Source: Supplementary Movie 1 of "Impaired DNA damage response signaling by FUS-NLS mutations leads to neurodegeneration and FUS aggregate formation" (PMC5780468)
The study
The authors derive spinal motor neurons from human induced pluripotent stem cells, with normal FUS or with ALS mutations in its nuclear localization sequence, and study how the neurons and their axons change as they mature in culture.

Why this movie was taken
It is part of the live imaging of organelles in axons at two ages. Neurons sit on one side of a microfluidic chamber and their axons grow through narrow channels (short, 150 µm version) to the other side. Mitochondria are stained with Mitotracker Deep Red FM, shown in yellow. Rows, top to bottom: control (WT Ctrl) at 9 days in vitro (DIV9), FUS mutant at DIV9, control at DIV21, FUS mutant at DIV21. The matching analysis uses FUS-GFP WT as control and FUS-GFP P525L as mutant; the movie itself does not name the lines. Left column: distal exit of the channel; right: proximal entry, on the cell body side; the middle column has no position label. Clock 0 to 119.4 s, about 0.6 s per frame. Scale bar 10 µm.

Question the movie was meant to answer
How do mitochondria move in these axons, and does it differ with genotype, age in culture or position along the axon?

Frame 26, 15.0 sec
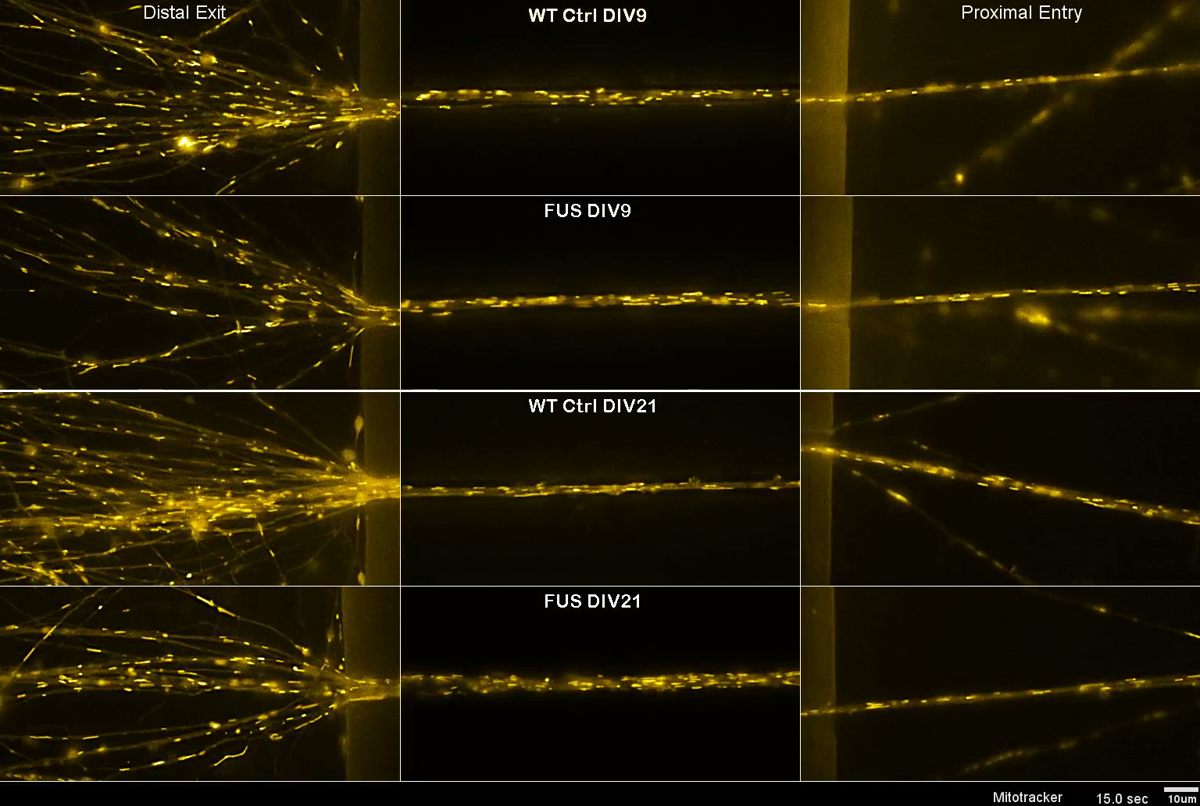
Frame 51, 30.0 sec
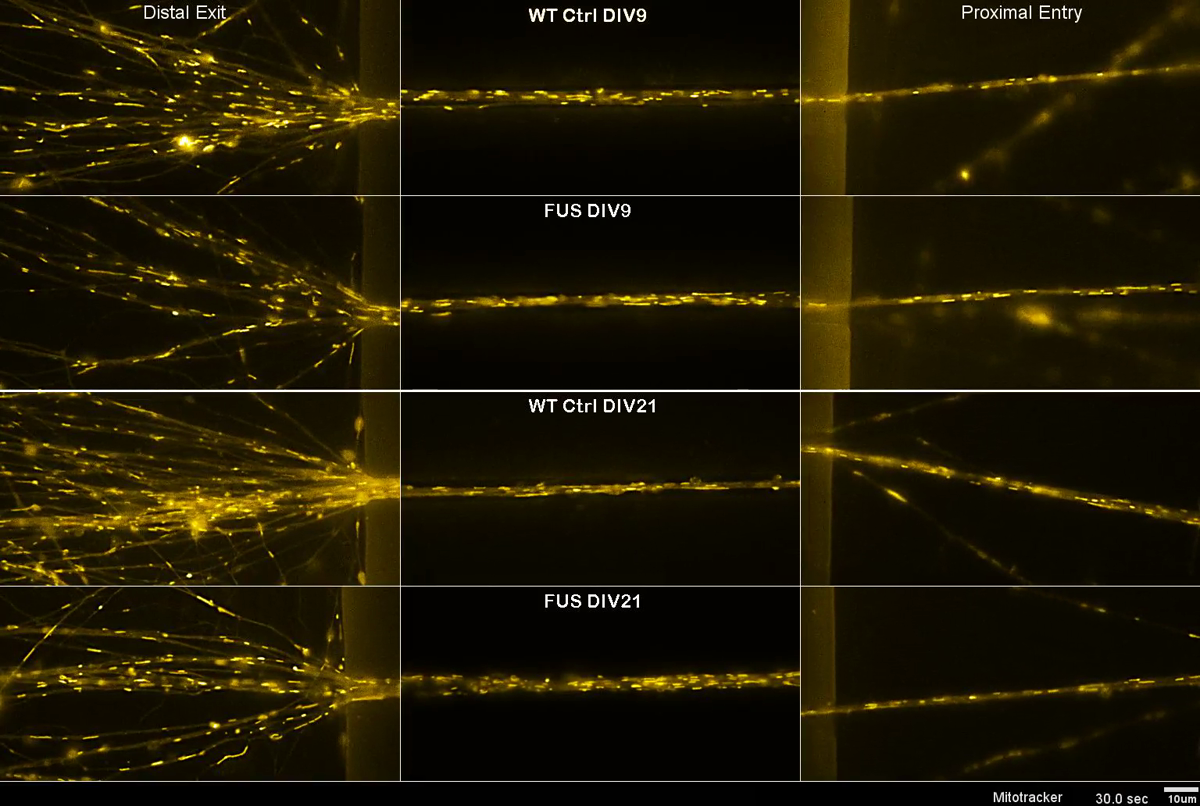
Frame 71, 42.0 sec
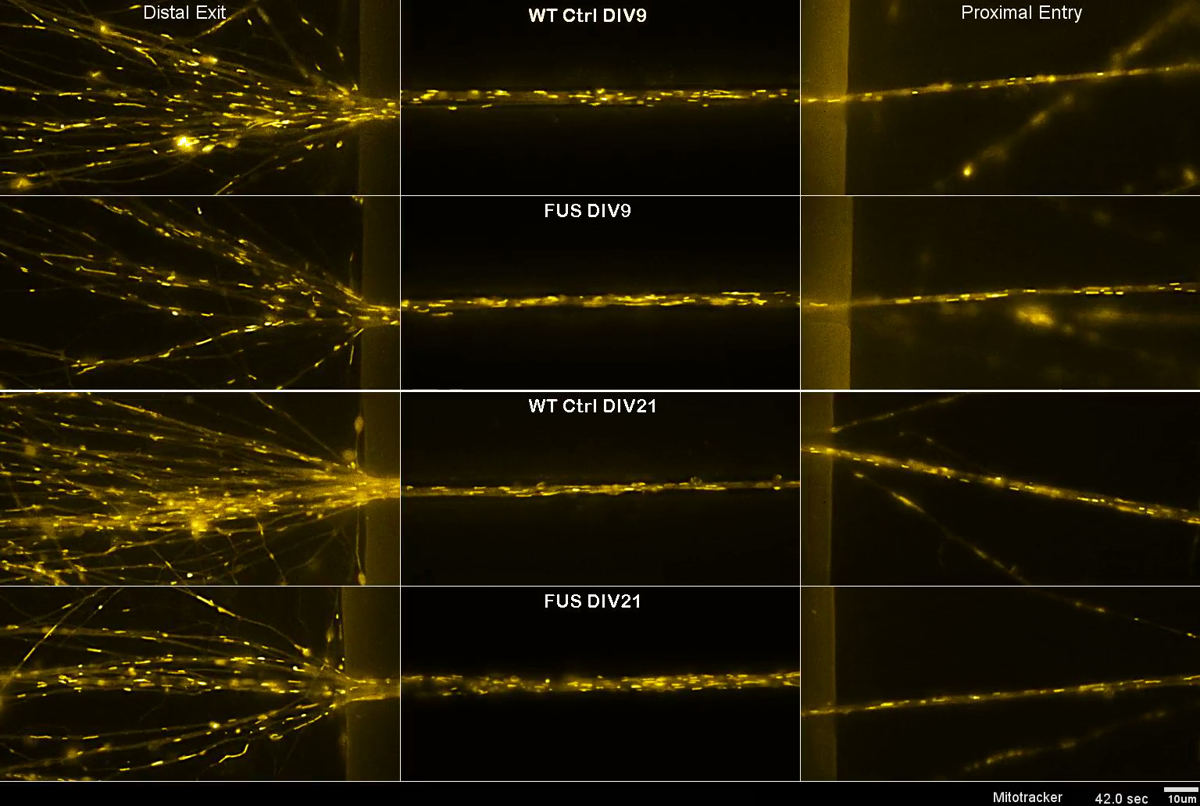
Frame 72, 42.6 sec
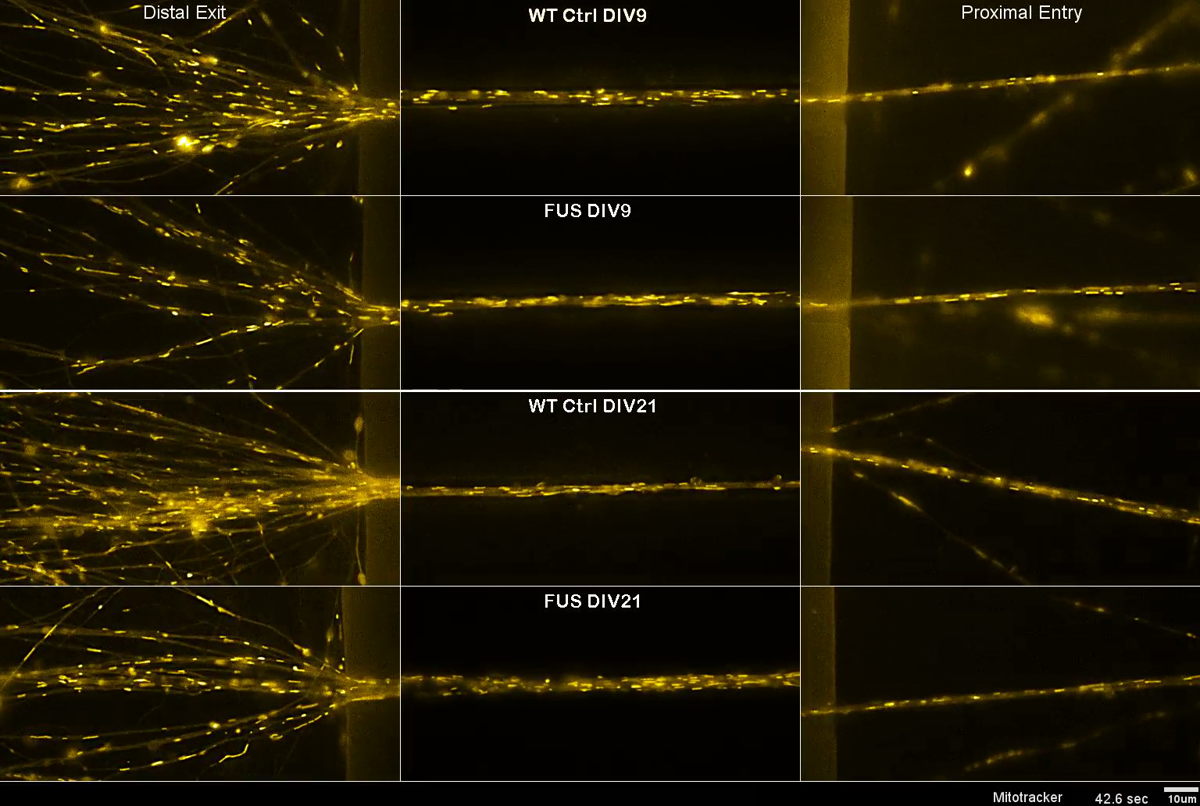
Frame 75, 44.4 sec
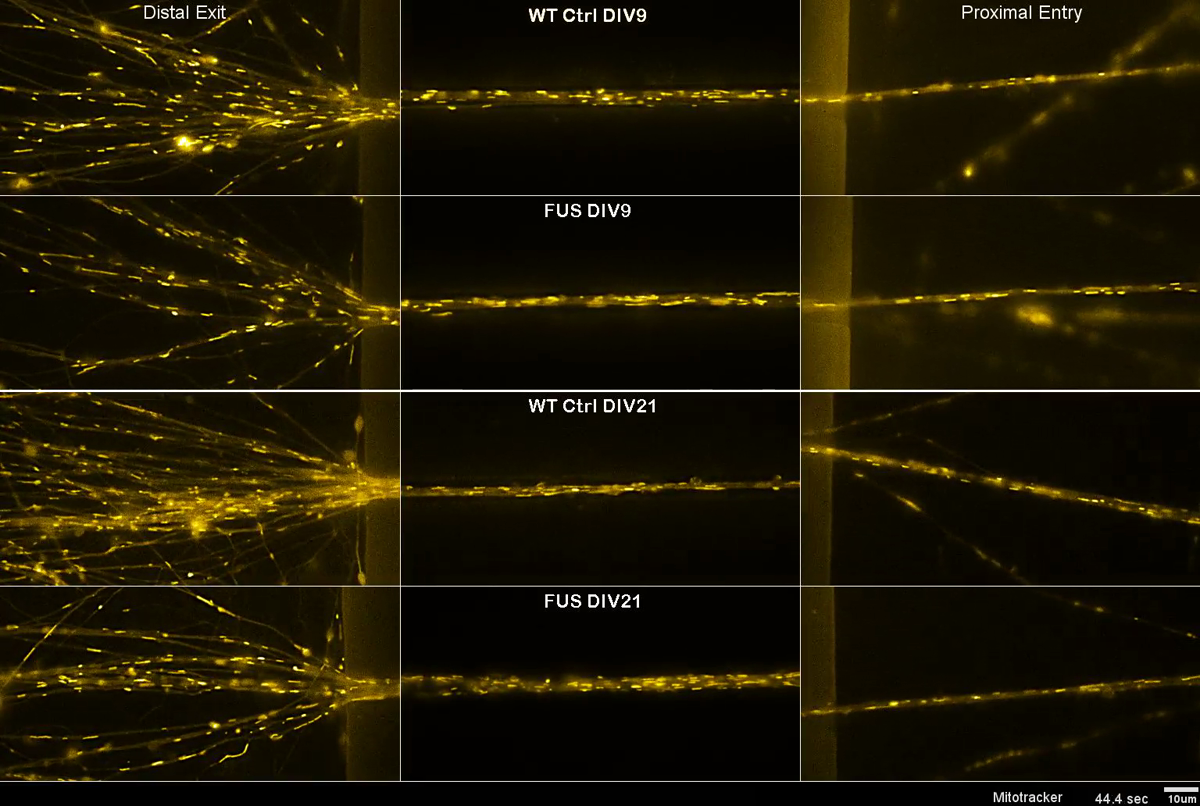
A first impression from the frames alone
Mitochondrial arrest limited to the mature mutant's distal axons. Seen: over about 90 s some 84% of mitochondria keep their places in this fan, against 58% in the DIV21 control, 54% in the DIV9 control and 40% in the DIV9 mutant (values from the notes). The same mutant culture still moves cargo in its channel and proximal bundle. Inference: a late, local defect such as over-anchoring, loss of local energy or damaged distal tracks, rather than a general loss of motors. The distal fan still holds many labelled mitochondria, so they reached it earlier and were stranded there.

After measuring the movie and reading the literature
Mitochondria stop in mature mutant distal axons
In older nerve cells with an ALS mutation in FUS, mitochondria in the far ends of the axons (and, in the one channel shown, in the channel too) sit almost still while those near the cell body move; the distal arrest is the paper's own main result.

What is missing comes first. The cause of the arrest is untested in these movies: no energy, membrane-potential or microtubule measurement exists for this fan, and it is one field.

In that field the stillness is real. In 1 DIV21 mutant fan against 3 of 3 comparison fans, mitochondria keep their places over 90 s at 84-85% beyond chance, against 53-59% (control DIV21), 52-57% (control DIV9) and 39-48% (mutant DIV9). Only 72 of 540 tracks end 1.2 um or more from their start, against 30-41% elsewhere. Matching density or blurring and adding noise to all fans alike leaves the difference. Parked mitochondria also jitter less, but this fan is sharper and more affected by video compression, so I do not build on that.

The claim that the same mutant still moves cargo in its channel is not supported. That panel slides by about 3 pixels; once corrected, moving time is 3.5% against 10.0-16.5% in other channels. It is less complete than in the fan and closer to controls when all panels are blurred equally. The proximal entry does move: 19.1% of track-time even relative to neighbours, so this is not sway.

The distal stillness repeats in 5 of 5 further untreated mutant fields, covering lysosomes and JC-1, with movie 3 Mitotracker the weakest (0.81 v 0.70 in control; its proximal partner 0.76). Drug fields mostly agree with the paper, but etoposide and DNA-PK inhibitor separate weakly in the single fields I measured.

Because lysosomes stop too, a mitochondrial tether is unlikely. Energy failure leads among shared causes, from the distal loss of JC-1 signal in all four mutant lines and from distal oligomycin; damaged tracks remain possible. This is inference.

The finding is not new. The movie's caption states it, the text calls it a virtual distal arrest appearing after 9 DIV, and Fig. 4, Supplementary Fig. 2 and Supplementary Tables 1-2 plot it. Nearest independent work is PMC5636840.

What I did not find in print is the arrest in the middle of the short channel, from one channel, and not supported by the poor lysosome panel. By eye, the fan labelled FUS DIV9 in movies 1 and 2 is labelled Ctrl 21 DIV in Fig. 4a. All such comparison fans move, so the DIV21 mutant result stands, but age and genotype comparisons among them need care.

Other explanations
(1) Track damage or altered tubulin, about 25%. For: HDAC6 inhibition restores transport in FUS motor neurons (PMC5636840); distal nocodazole reduces motility of both cargoes. Against: no microtubule evidence in these movies. (2) Dying or photodamaged axons, about 15% as a contributor to this fan. For: Fig. 2 shows later axon fragmentation. Against: Fig. 2 shows little fragmentation at 21 DIV; arrest recurs in other fields. (3) Mitochondrial over-anchoring (syntaphilin), about 5%. For: mitochondria stay put. Against: lysosomes also stop. Untested: no anchoring measurement. (4) General motor loss, under 5%: proximal panels move. (5) Density, focus, drift or compression as the cause of the still fan, under 5%; drift did fake motion in the middle panel.

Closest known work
Nearest: PMC5780468 itself (opened), same finding and movie. PMC6233479 (opened, passages): same group; distal 'pronounced organelle arrest' in FUS with near-normal proximal signature; distal and proximal readouts in 900 um channels. PMC11101837 (opened, passages): exclusively distal loss of motility and potential at 21 days. PMC5636840 (opened, passages): independent; progressive loss of moving mitochondria in FUS motor neurons, normal at 2 weeks; the passages read do not compare distal with proximal. PMC7957795 (abstract opening only): FUS P525L does not directly block kinesin-1. Left as new: only the arrest in the middle of one short channel.

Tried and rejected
Drift, focus, density, brightness/noise and repeated frames as the cause of the still fan: rejected. Proximal motion being only sway: rejected by neighbour-relative tracking. Clear gradient of arrest along the middle panel: none seen. Middle-panel lysosomes in movie 2: compression makes them unusable, and as measured they do not support arrest. Claim that jitter is lost: kept only as a measurement, since sharpness and compression differ. Script matching of Fig. 4a to movies: figure file not available to scripts.

